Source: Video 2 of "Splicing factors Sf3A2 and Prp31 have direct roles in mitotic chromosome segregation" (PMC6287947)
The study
The authors use RNAi to deplete the pre-mRNA splicing factors Sf3A2 or Prp31 from cultured Drosophila S2 cells, and ask whether and how these proteins matter for cell division. They combine fixed-cell staining, live imaging and biochemistry.

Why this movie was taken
It is part of the live-imaging comparison of mitosis in mock-treated and RNAi-treated S2 cells; this one shows cells treated with double-stranded RNA against Sf3A2 (cells are grown 4–5 days after dsRNA treatment). The cells express histone-GFP (green, marks chromosomes/DNA) and mCherry-tubulin (red, marks microtubules). Single panel, 200 by 200 pixels, with one cell near the centre and others around it. Spinning-disk confocal; each frame is a maximum projection of eight optical sections 1 µm apart, taken about every 2 min. The printed clock (h:min:s from the start of imaging) runs from 00:00:00 to 04:12:34. No scale bar is visible in the frames shown.

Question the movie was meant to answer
How do the chromosomes and microtubules behave over time in a dividing cell depleted of Sf3A2?

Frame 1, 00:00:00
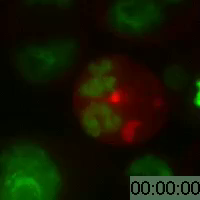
A Drosophila S2 cell builds its mitotic spindle from several microtubule sources. Centrosomes mature into asters at mitotic entry, while chromosomes and kinetochores also promote microtubule growth. Kinetochores then capture microtubule ends, chromosomes align, and the spindle checkpoint delays anaphase until attachment is complete. In the mock-treated S2 cell filmed for this study, anaphase begins about 45 minutes after the chromosomes line up. Sf3A2 is a U2 snRNP splicing factor, so its loss could disturb division indirectly, through poor splicing of mitotic transcripts, or directly, if the protein also acts on the spindle. The movie can show how division goes wrong, but it cannot by itself separate these routes.

The central cell is rounded and appears to be entering mitosis, probably in late prophase or early prometaphase. Its histone-GFP-marked chromatin has gathered into thick, lobed masses on one side, with no metaphase plate. Tubulin is concentrated in a bright focus beside the chromatin, probably a centrosomal aster, and in a weak spot toward the far cortex that could be another. A broader, sharp-edged patch nearby has no visible fibres and is harder to identify. No bipolar spindle has formed yet, and much of the tubulin remains diffuse. One frame cannot tell whether this is a normal early stage or already a defect.

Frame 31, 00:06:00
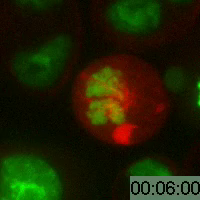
The cell appears to have moved from late prophase into prometaphase, with microtubules now reaching in among the chromosomes. Between about 2 and 4 minutes tubulin fibres extend from the focus beside the chromatin into both chromatin masses, which fits breakdown of the nuclear barrier, although no envelope marker is present to prove it. By 6 minutes that compact focus has spread into a loose, splayed array, and a faint tubulin spot lies across the chromatin near the cortex, possibly a second pole. The chromosomes have drawn into a tighter, more finely divided group, probably through continued condensation and early microtubule capture, but they form no plate.

The broad tubulin patch keeps its sharp edge and sends no clear fibres to the chromosomes, so it behaves like a tubulin accumulation rather than an aster. Neighbouring cells brighten too, so the overall signal rise cannot be read as polymer growth. This timing is still compatible with normal mitosis.

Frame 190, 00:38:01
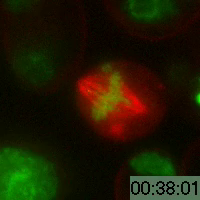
The cell has built a bipolar spindle and brought most chromosomes to its equator, so losing Sf3A2 has not blocked these steps here. Microtubules span the chromosomes by about 10 minutes. The first pole, against the cortex, starts as two separate tubulin foci at 10-18 minutes that draw together into one by 20-22. The second pole forms where the original focus dispersed: fibres there meet at an apex from 8 to 14 minutes, splay from about 16 to 24, and converge again by 26-28. Minus-end motors gathering chromosome-derived and centrosomal fibres could do both, but the second pole is already unsteady. The weak spot at the far cortex stays outside the spindle, so it was probably not a spindle-forming aster at this stage.

A large chromosome mass stranded behind the first pole, tied to the rest by a thin chromatin strand, moves along the spindle's flank after 22 minutes and joins the plate by 38, probably through motor-driven congression and new kinetochore attachments. The plate remains ragged, with an arm toward the second pole and a small outlying piece.

The tubulin patch dims after 28 minutes while neighbouring nuclei dim too, so a shift out of focus is likely. No anaphase has begun, but 38 minutes alone does not establish arrest.

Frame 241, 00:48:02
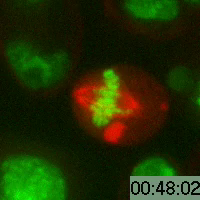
The cell has reached a metaphase-like state and gathers its chromosomes further, without separating them. The small outlying piece of chromatin merges with the end of the plate by about 42-44 minutes. The arm that pointed toward the second pole at 38 minutes draws in, while another thin chromatin strand stretches along the spindle edge toward that pole from about 44 minutes and remains at 48. It is probably a chromosome, or its arm, that is not stably bioriented. Even one unattached kinetochore can sustain the checkpoint, but ten minutes of metaphase is still well within the roughly 45 minutes taken by the study's control cell, so no delay is evident yet.

The spindle stays bipolar, though its tubulin looks weaker and the first pole broader by 48 minutes. This could be early microtubule loss, but a focus shift is also likely, since neighbouring nuclei brighten together. The tubulin patch returns bright and sharp-edged after 40 minutes, so its dimming was a change of focus rather than dispersal into the spindle.

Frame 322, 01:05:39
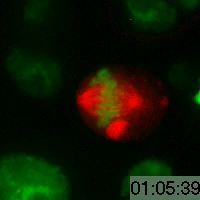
The cell is still in metaphase more than an hour into the recording, nearly half an hour after most chromosomes reached the equator, and its chromosomes are not static. The strand that pointed toward the second pole persists to about 56 minutes; another extends along the opposite spindle edge at 52-54. Both shorten by 58, and the plate is more compact by 63. Meanwhile, chromatin at one plate end bends toward the first pole from 52-56 minutes and remains hooked. Chromosomes are therefore probably still correcting or losing attachments, although unattached arms pushed about by microtubules could look similar. The control cell of this study spent about 45 minutes between alignment and anaphase, so the time alone is not yet abnormal; the unsettled plate is the clearer sign of trouble.

The spindle remains bipolar, with both poles distinct and fibres running through the plate at 65 minutes, which weakens my earlier suggestion of microtubule loss. Histone-GFP dims in neighbouring nuclei too, so it does not indicate chromosome decondensation. Any defect so far concerns chromosome alignment rather than building a spindle.

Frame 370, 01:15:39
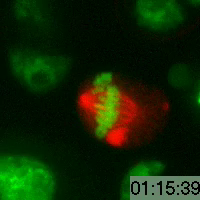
The cell remains in metaphase about 37 minutes after most chromosomes reached the equator, close to the roughly 45 minutes the study's control cell needed before anaphase, with no sister chromatids separating. The main plate looks narrower and more sharply defined by 75 minutes, but the hooked chromatin at its end does not integrate. It becomes a distinct cluster displaced toward the first pole, with thinner chromatin trailing along that face of the plate. These chromosomes are probably not stably bioriented, so they could keep the checkpoint active, though that is still inferred.

The spindle's second half changes too. Its pole is compact until about 70 minutes, then dims and broadens, and by 75 minutes its fibres end in a wide arc rather than a point, while the first pole stays focused. Motors may be failing to hold those minus ends together, at the same pole that splayed between 16 and 24 minutes. Neighbouring nuclei brighten and sharpen over the same minutes, so a focus shift may explain part of this and the stronger histone signal.

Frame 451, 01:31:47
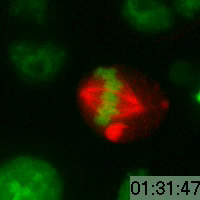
The cell is now delayed before anaphase: at nearly 92 minutes, about 54 minutes have passed since most chromosomes reached the equator, longer than the roughly 45 in the study's control cell. It can nevertheless repair both faults seen at 75 minutes. The cluster displaced toward the first pole rejoins the plate by about 80-84 minutes, so my statement that it does not integrate held only briefly. The second pole narrows again from 78 minutes and forms a clear apex by 84 and at 92. Any loss of focus was therefore reversible, or partly a change in viewing depth, rather than progressive motor failure.

The alignment is not stable. A small hook reappears at one plate end by 86 minutes, and by 92 the plate is sinuous, with both ends bent toward the first pole while microtubule bundles run through it. Chromosomes are probably still gaining and losing balanced attachments, which could keep the checkpoint from being satisfied. No sister separation is visible, so the main defect looks like failure to progress from a bipolar spindle.

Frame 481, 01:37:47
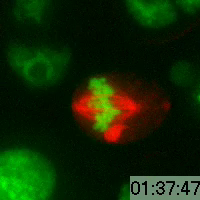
The cell stays in its metaphase-like delay, about an hour after most chromosomes reached the equator, and sister chromatids remain unseparated. Both spindle poles stay focused, with microtubule bundles crossing the plate, so spindle collapse does not explain the continued delay.

The spindle turns slightly, mainly between about 94 and 96 minutes, bringing its axis closer to the cell's long axis. The tubulin patch and far cortical spot barely move, so the spindle probably turns within the cell rather than the whole cell rolling. Cortical motors pulling on microtubules could do this, but the cell also becomes slightly flatter, which could help.

The plate becomes more zigzagged. One end remains offset toward the first pole, while by 98 minutes chromatin bulges from the plate toward the second pole. Chromosomes are probably still shifting between the two poles' pulls, consistent with unstable attachments, although the turn may expose a different view of an already uneven plate. Neighbouring nuclei also brighten, so the stronger histone signal does not show extra condensation.

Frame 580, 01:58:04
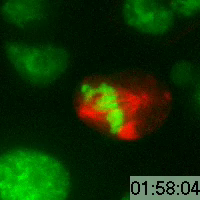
The cell comes close to full alignment, then loses it, and still does not enter anaphase about 80 minutes after most chromosomes reached the equator. By 108-110 minutes its plate is straight and compact between two focused poles. One small chromatin piece stays off the plate end, on the first pole's side, which could be enough to keep the checkpoint active, although checkpoint signalling is not marked.

From 114 minutes the spindle and plate tilt again, and by 118 chromatin spreads from that same end toward the cortex beside the first pole, connected to the plate by a thin strand. The rest of the plate stays together, so this is not anaphase. Unstable attachments probably explain the scatter; gradual cohesion failure during a long metaphase is another possibility, but sister chromatids cannot be resolved.

The second pole splays into a broad, broken array by 118 minutes. Its focus has recovered before, so this may be reversible or partly due to spindle tilt.

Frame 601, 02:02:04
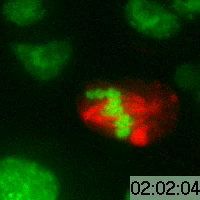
The cell is still delayed before anaphase, about 84 minutes after most chromosomes reached the equator, and the chromosomes that scattered from the plate are not returning to it. Instead they line up: by 120 minutes the loose cluster and its thin bridge have become a thick, continuous row, and by 122 a straighter, narrower arm runs from the plate end along the spindle's outer flank, on the first pole's side. The arm lies outside the main microtubule bundles rather than leading into the focused pole, so these chromosomes probably lack stable attachment to both poles. Several chromosomes in a row or long trailing arms could look the same. The rest of the plate stays together and no matching set moves toward the second pole, which argues against anaphase.

The second half-spindle remains poorly focused. Its fibres run nearly parallel at 120 minutes and taper only weakly by 122, while the first pole keeps its apex. Impaired minus-end focusing is possible, but spindle tilt could still contribute.

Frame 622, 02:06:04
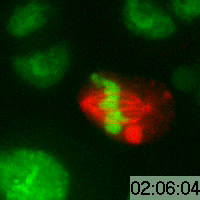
The cell stays in its metaphase-like delay at 126 minutes, about 88 minutes after most chromosomes reached the equator, but its second pole refocuses. Fibres there begin to converge by 124 minutes and meet at a compact tubulin spot by 126. The splaying was therefore reversible again, or partly a matter of tilt, which argues against permanent loss of minus-end focusing.

The spindle and main plate turn slightly together relative to the tubulin patch and far cortical spot. The misaligned chromosome arm swings further than they do: by 124 minutes it angles away from the first pole toward the nearby cortex, and by 126 its tip lies at the cell margin. It stays joined to the plate and outside the main microtubule bundles, so these chromosomes are probably still weakly or unevenly attached, perhaps pushed outward by microtubules. At the plate's other end, a short chromatin projection points toward the second pole. Both ends are thus unsettled, and no sister separation is visible.

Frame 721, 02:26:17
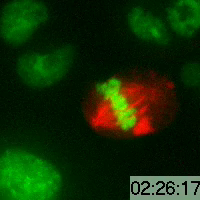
The cell is still delayed before anaphase at 146 minutes, about 108 minutes after most chromosomes reached the equator, but it partly recovers its scattered chromosomes. The arm that reached the cell margin draws back by 130 minutes, while a separate patch of chromatin appears within the first half-spindle. By 142 minutes both have largely merged into the plate end, leaving a short cluster offset toward the first pole's side at 146. This corrects my note at 122 minutes that the chromosomes were not returning. New kinetochore attachments and motor-driven congression could bring them back, but the remaining offset suggests biorientation is still incomplete.

The spindle and plate turn together, mostly after 136-138 minutes. The tubulin patch and far cortical spot move the same way, so part of this turn may belong to the whole cell and not only to forces on the spindle. The first pole is focused again by 142, whereas the second half-spindle, briefly tapered at 132, ends in separated bundles by 146. Its focusing again looks unstable, though tilt may contribute.

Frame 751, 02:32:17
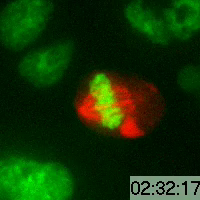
The cell remains in its metaphase-like delay at 152 minutes, about 114 minutes after most chromosomes reached the equator, but it now brings the offset cluster back into line. The cluster merges with the plate end by 148-150 minutes, leaving a continuous, fairly straight plate with no clear outlier by 152. Renewed kinetochore attachment and congression probably explain this, although spindle rotation could hide a small offset along the line of sight. Sister chromatids do not separate, so visible alignment is still not followed by anaphase; a few faulty attachments could keep the checkpoint on without displacing a chromosome much.

The spindle swings part of the way back, by about 8 degrees, as its first pole moves along the nearby cortex away from the tubulin patch, which largely keeps its place in the cell. The turning is therefore not one-way, as if the pulls on the spindle were shifting. The second half-spindle appears to shorten, ending by 152 minutes as a blunt group of bundles close to the plate. Its minus ends are still poorly gathered, and some microtubules may have been lost, but tilt out of the imaging plane could also shorten it.

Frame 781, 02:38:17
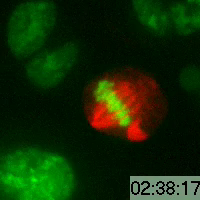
The cell is still in its metaphase-like delay at 158 minutes, about two hours after most chromosomes reached the equator, and the full alignment seen at 152 does not last. From about 156 minutes most of the plate looks narrower, but chromatin at the end away from the tubulin patch forms a broader clump offset toward the first pole's side. Those chromosomes are probably losing balanced attachment again. The spindle is also turning, so a more edge-on view could narrow the plate and expose an offset hidden earlier. No sister chromatids separate.

The spindle reverses its swing again: the first pole slides along the cortex toward the tubulin patch and the plate tilts with it by nearly 20 degrees, consistent with cortical pulling, while the cell rounds up by 158. The second half-spindle dims at 154-156, then brightens by 158 as separate bundles with no common apex. Its microtubules therefore were not progressively lost, as I suggested at 152, but their minus ends remain poorly gathered.

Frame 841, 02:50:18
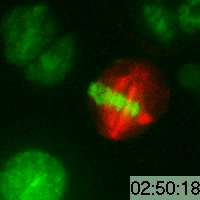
The cell is still in its metaphase-like delay at 170 minutes, about 132 minutes after most chromosomes reached the equator, with no sister separation. The clump offset at 158 swings into line with the plate by about 162-164 but extends to the cortex, beyond the main microtubule bundles. Those chromosomes probably still lack strong attachment to both poles, although their kinetochores are not marked. A thick microtubule bundle crosses a narrower part of the plate near the other end.

The second half-spindle's fibres converge on a distant apex by 162-164 minutes, then separate into bundles that taper only loosely by 170. The apex lies where the far cortical tubulin spot had just been, so that spot may be a centrosome that this half-spindle reaches only at times. The first pole broadens and refocuses by 168-170. Minus-end gathering thus remains possible but unstable, with tilt a contributor.

After 164 minutes the spindle turns faster, and this time the tubulin patch swings the same way by a similar amount. The whole cell or its cytoplasm may therefore be rolling, so cortical pulling on the spindle need not explain this turn. The patch's smaller outline could also reflect rolling.

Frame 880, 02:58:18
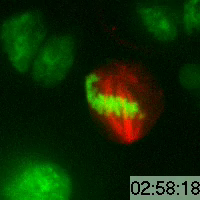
The cell is still in its metaphase-like delay at 178 minutes, about 140 minutes after most chromosomes reached the equator, and it is losing alignment again at the plate end that lay against the cortex. By 174 minutes chromosomes there turn toward the second pole's side, and by 178 they form a thin arm along the cortex with its tip curled inward. The clump at this end was offset toward the first pole at 158, so these chromosomes probably lack a stable, balanced attachment and are pulled or pushed either way. No matching set moves toward the first pole, which argues against anaphase.

The first pole stays focused, while the second half-spindle, whose bundles reach far and roughly converge at 172, dims into short, separate bundles by 178. The tubulin patch almost vanishes between 172 and 174 minutes, leaving a faint spot where a small chromatin fragment may lie. Continued cell rolling could carry both patch and second pole out of view; the patch has reappeared before, so dispersal is not established.

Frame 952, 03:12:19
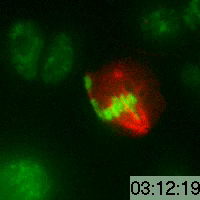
The cell remains blocked before anaphase at 192 minutes, about 154 minutes after most chromosomes reached the equator, and its alignment worsens. The cortical arm seems to shorten until 182 minutes, then lengthens toward the second pole's side. From 184-186 its tip pinches into a separate chromatin piece, which by 192 is well apart from the thinning arm, with a faint tubulin line between them along the cortex. At the plate's other end, a small strand reaches into the first half-spindle. The bulk stays together, so this is not coordinated anaphase; unstable attachment probably explains it, though cohesion fatigue, in which sisters are slowly pulled apart during a long delay as seen in human cells (PMC3149067), becomes more plausible.

The second half-spindle regains thick bundles meeting at a broad apex by 180-182, so its dimming at 178 was not lasting loss. It then shrinks to stubs, leaving an isolated tubulin spot by 192. This spot lies on the second pole's side, where the bundles had met, whereas the old patch vanished across the plate beside the first half-spindle; it is therefore more likely left-behind pole material or the far cortical spot. The first pole broadens too. Microtubules may be depolymerising, but tilt and the neighbours' dimming leave this uncertain.

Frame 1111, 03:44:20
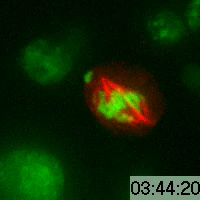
The cell is still blocked before anaphase at 224 minutes, about three hours after most chromosomes reached the equator. It has restored a sharply bipolar spindle, but its chromosomes are spreading along the spindle. Thick bundles reappear in the second half-spindle by 202 minutes and converge by 218-224, while the first pole narrows to a point. The stubs at 192 therefore did not mark lasting depolymerisation. The isolated tubulin spot stays apart from these bundles until it is lost from view at about 214-216, so the pole refocused without it. It could still be a detached centrosome: Drosophila cells can build functional bipolar spindles without centrosomes (PMC9323100).

The cortical arm draws back by 202 minutes, leaving the chromatin fragment at the cell margin; beads of chromatin trail between them until about 200. The plate then thickens. By 224 the plate end that bore the arm sends chromatin both ways along the same flank of the spindle, a prong toward the second pole and a lobe toward the first, while a strong bundle crosses the middle. No two coherent sets move apart. Opposite movement from one place fits cohesion fatigue, but differently attached whole chromosomes could do the same and sisters are unresolved. A refocused spindle is evidently not enough to restore alignment.

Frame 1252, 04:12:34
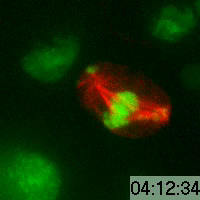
The cell ends the recording still blocked before anaphase, about three and a half hours after most chromosomes reached the equator, with some chromatin now at the first pole. From 226 minutes the lobe that pointed there separates from the main mass, moves poleward by 230-232 and then stays at that pole, with a thin chromatin thread trailing back toward the equator from about 238. Kinetochores attached to only one pole, or dynein, probably carried it. On the same flank the opposite prong largely draws back, leaving a faint scrap near the cortex, and the main mass compacts into thick lobes at the equator. This is not coordinated anaphase. The pieces could be whole chromosomes or chromatids freed by cohesion fatigue.

Both poles blur around 242 minutes and recover, though the chromatin-bearing pole ends broad against the cortex. The cell lengthens by about a fifth and the spindle by somewhat more, so the second pole reaches the older detached fragment, but no furrow forms. Condensed chromatin and a persistent spindle argue against mitotic exit. Overall, this Sf3A2-depleted cell builds a bipolar spindle but cannot keep its chromosomes aligned or enter anaphase. That fits prolonged checkpoint signalling from faulty attachments, but leaves open whether Sf3A2 acts directly or through splicing.

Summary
A dividing cell builds a bipolar spindle, attaches sister kinetochores to opposite poles, and normally starts anaphase once the checkpoint is satisfied. This Sf3A2-depleted cell manages only the first steps. Its condensed chromosomes meet microtubules within 2-6 minutes. Two tubulin foci merge into one pole by 22 minutes, the opposite pole settles by 26-28, and most chromosomes reach the equator by 38. It then stalls for about three and a half hours. Chromosomes repeatedly leave and rejoin the plate: a cluster is displaced at 75 minutes, an arm extends at 122, and alignment looks nearly complete at 152 before failing again. One pole stays mostly focused while the other splays and regathers several times. From about 184 minutes a chromatin piece separates from a cortical arm; by 224 the same plate end sends chromatin toward both poles, and by 232 a second piece reaches one of them. At 252 minutes the main chromatin is still condensed at the equator, with no coordinated anaphase or furrow. Unstable kinetochore attachments and continued checkpoint signalling probably explain this, but neither was marked.

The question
The movie answers the question clearly for this cell's visible behaviour, and only partly for its cause. The chromosomes congress but never stay stably aligned or segregate, while microtubules keep a bipolar spindle whose focus and orientation fluctuate. The study's control cell, filmed the same way, begins anaphase about 45 minutes after its plate forms, so this cell's delay becomes abnormal only after about 85 minutes. The frames at 92, 122 and 170 minutes show the prolonged, uneven metaphase-like state; the one at 252 shows condensed chromatin still on a spindle, with some at a pole. One cell against one control cannot show how typical this is, or exclude RNAi off-target or imaging stress. The movie also cannot distinguish poor splicing of mitotic transcripts from a direct mitotic role for Sf3A2. In human cancer cells, losing several splicing factors weakens sister cohesion through mis-splicing of sororin (PMC7919097), so an indirect route is realistic. What happens beyond 252 minutes is unknown.

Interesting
1. The cell carries a sharp-edged tubulin patch that contributes no clear fibres to the spindle and is visible until about 172 minutes. It could be a tubulin aggregate or an inactive microtubule-organising site; confidence in its identity is low. Centrosome markers, a polymer-specific probe and comparison with more control cells would test this.

2. The two poles differ: the second has an apex at 8-14 minutes, splays by 24, regathers by 28, and keeps splaying and refocusing. A small tubulin spot at the far cortex lies where its fibres briefly converge at 162-164 minutes, and a spot on that side is later left apart from it. The second pole may lack a firmly attached centrosome or enough minus-end-focusing activity. Confidence in the fluctuation is moderate, because tilt contributes, and low in the spot's identity. Imaging centrosome and minus-end markers in full 3D would help.

3. Chromatin detaches only late, with one piece left at the cortex and another drawn to a pole while the bulk stays central. This may be cohesion fatigue secondary to the delay, as described for human cells held in metaphase (PMC3149067), or movement of whole, wrongly attached chromosomes. Confidence in the detachment is fairly high, but low in the mechanism. Sister-centromere labelling, checkpoint markers such as Mad2, and Mad2 co-depletion could separate these causes and test whether the checkpoint holds the arrest.

